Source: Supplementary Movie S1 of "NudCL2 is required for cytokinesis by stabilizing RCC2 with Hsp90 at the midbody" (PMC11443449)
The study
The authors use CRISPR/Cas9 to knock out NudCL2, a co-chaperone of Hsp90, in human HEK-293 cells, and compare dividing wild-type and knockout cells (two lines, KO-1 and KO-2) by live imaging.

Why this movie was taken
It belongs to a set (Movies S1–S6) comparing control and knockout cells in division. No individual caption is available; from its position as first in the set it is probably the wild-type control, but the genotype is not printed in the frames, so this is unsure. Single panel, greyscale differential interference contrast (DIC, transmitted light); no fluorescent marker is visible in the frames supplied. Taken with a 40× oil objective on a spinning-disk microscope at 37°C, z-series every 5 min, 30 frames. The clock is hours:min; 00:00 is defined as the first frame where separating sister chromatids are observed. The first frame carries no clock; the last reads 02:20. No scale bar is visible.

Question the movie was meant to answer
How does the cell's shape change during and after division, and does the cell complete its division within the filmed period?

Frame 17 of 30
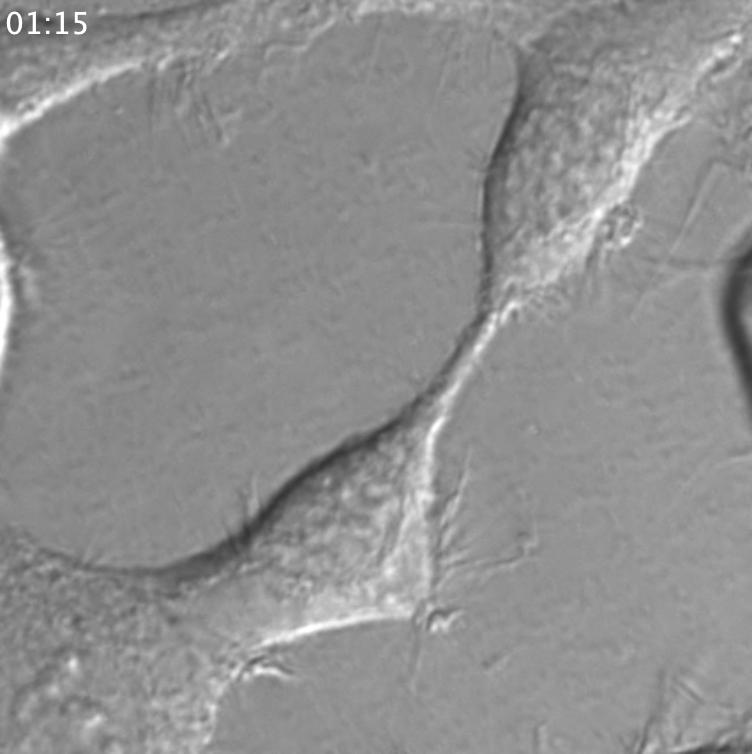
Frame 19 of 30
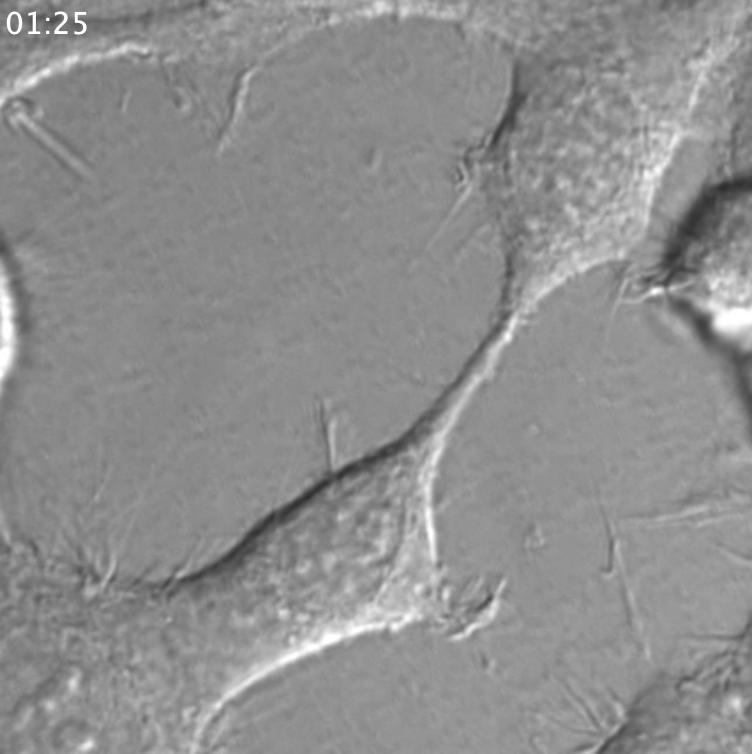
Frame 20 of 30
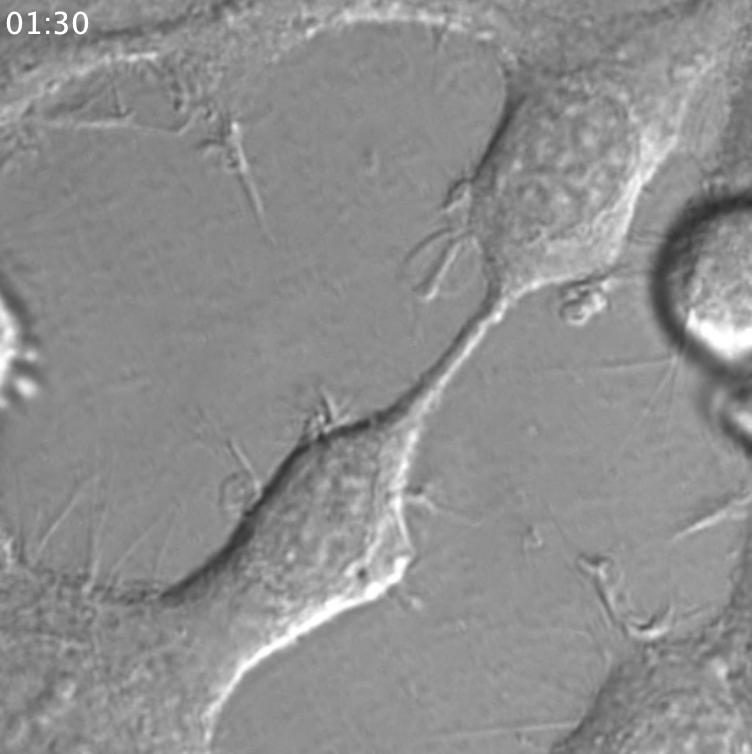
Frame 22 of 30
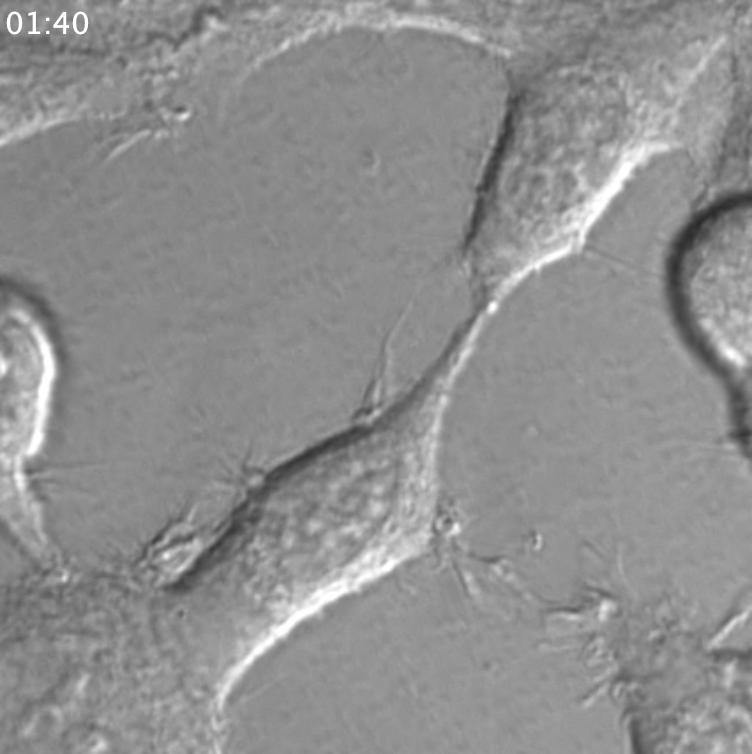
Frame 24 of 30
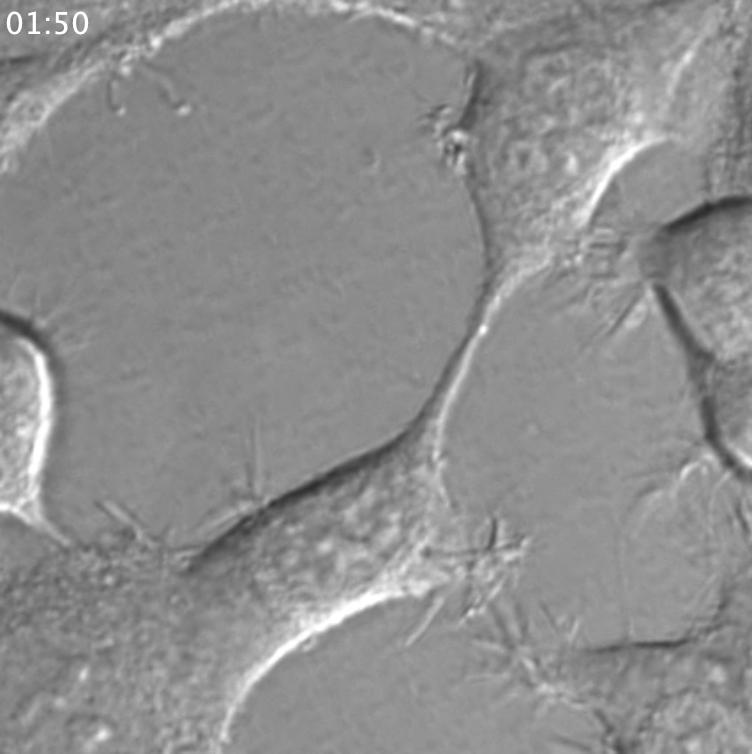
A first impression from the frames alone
The bridge arm refills while its narrowest part continues to narrow. At 01:30–01:40 the bridge shortens and the arm of one daughter fills into a cone, then empties again by 01:50. The narrowest part does not widen with it and appears thinner at 01:40. If stretch alone set the width, shortening should thicken the whole bridge. This suggests two compartments: a compliant arm that exchanges cytoplasm with its cell, and a stiffer or actively constricting core. The width is close to what DIC can resolve, and focus or shear direction could bias it.

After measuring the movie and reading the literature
Bridge arm fills while midbody neck stays thin
In one dividing human cell, the outer part of the thread joining the two sisters filled by about half and drained within ten minutes while the neck beside the midbody did not widen, but the neck's behaviour did not repeat in the only other movie where it could be measured.

First, what could not be tested: this transmitted-light movie has no marker for membrane, cytoplasm or tension, and one image per five minutes. It can show shapes, not causes. The full pattern rests on one cell; in the one other movie with a measurable bridge, the neck did not repeat it.

After division the daughters stay joined by a thin bridge with a dense midbody. In this wild-type HEK-293 cell (printed as WT in Fig 1C) the first reader saw one arm of the bridge fill and empty around 01:30-01:50 while the narrowest part kept thinning.

The pixels bear this out. The lower arm, 60-140 px from the midbody, gained 55% in summed width between 01:30 and 01:35 and was back by 01:45. The neck, 8-30 px away, did not widen: 21.9, 17.5, 17.4, 16.0 px at 01:30-01:45. Scaling with the arm would have taken it to about 34 px. A separate mask agrees. A weaker episode occurs at 02:10. Background is steady and a speck on the substrate stays put.

Several results limit this. A cut running further from the midbody puts the first drop at only 22 to 21 px, so 'did not widen' is safer than 'narrowed at that moment'. A thin fibre reads 13 px, so thinning after about 01:45 cannot be followed. The 'shortening' is mostly the cell's shoulder moving toward the midbody, which is the filling itself; the daughters were not shown to approach, so a fall in tension is not established. In S9 (control siRNA) the cell base also fills the arm and later withdraws, but its neck fluctuates between 28 and 41 px and then thins together with the stalk to 23 px. S2, S3, S4 and S7 had no measurable mature bridge.

The likeliest account is ordinary: the lower daughter reshapes and its conical base slides along the bridge and back, while the neck follows its normal maturation. Widths grade smoothly, so two separate compartments are not seen. Active constriction, microtubule compaction and surface tension cannot be told apart here.

The paper does not report this in the text and figures examined; its figure skips 01:05-02:15. The nearest paper opened, a review of bridge mechanics, already describes progressive narrowing, local pinching and compression when daughters move together; septin work adds local narrowing. What remains is a single-cell trace. Labelled membrane and tubulin at one-minute intervals, in all planes and many cells, would decide whether the neck resists refilling.

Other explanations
(a) A stiff or actively constricting core beside a compliant arm (first reader): compatible, about 10% as a literal two-compartment boundary. For: neck does not follow the arm in S1. Against: widths grade smoothly with distance; S9 neck and stalk thin together once the arm is empty; narrowing could be passive.
(b) Stretch alone sets width everywhere: about 5% for the S1 episode, since uniform scaling predicts about 34 px at the neck and 17-18 was measured. But the 'shortening' is mostly shoulder advance; the daughters were not shown to approach, so tension may not have fallen and stretch is not properly tested. S9 frames 19-26 are compatible with stretch.
(c) Focus, shear direction or resolution: about 10%. Frame 21 is rotated, the blur floor is about 13 px, and the size of the 20-to-21 drop varies with the window; arm change and lack of neck widening survive four edge definitions.
(d) A ruffle inflates frame 21's arm: partly true beyond about 130 px, not at 60-120 px; frame 22 still shows filling.

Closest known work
Nearest: PMC9730121 (passages opened), review of bridge mechanics. Same: bridges narrow from 1.5-2 um to 100-300 nm; myosin II pinches local sites; daughters may move toward each other before abscission, compressing the bridge. Differs: the passages give no trace of reversible arm filling against neck width in one cell. What is left as new is only that one-cell trace.
PMC3909275 (passages opened): anillin-septin collar narrows by 25%, microtubule bundle thins, narrow constriction sites flank the stem body. Same: local bridge narrowing. Differs: HeLa fluorescence, no arm filling in the passages read.
PMC3343096 (passages opened): Laplace-like pressure thins the furrow passively, with a bridge-dwelling phase; Dictyostelium, no arm episode.
PMC5823655 (abstract only): tension-driven abscission in fibroblasts; a different question.

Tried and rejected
Unconstrained ridge tracing jumped edges in frames 18 and 22; replaced by a step-limited tracer. Arm filling against bridge length rejected as near-circular. Nuclear distance as an independent length: lower nucleus indistinct in frame 21. Midbody-dot focus control only partly printed, not used. Low-threshold masks merged with background, in S1 and S9. S9 half-maximum trace is poor in frames 13-18, and it withdrew my earlier by-eye statement that S9's midbody end stays narrow throughout. No micrometre conversion: no reliable scale. Knockout movies cannot serve as negative controls because no mature bridge forms.

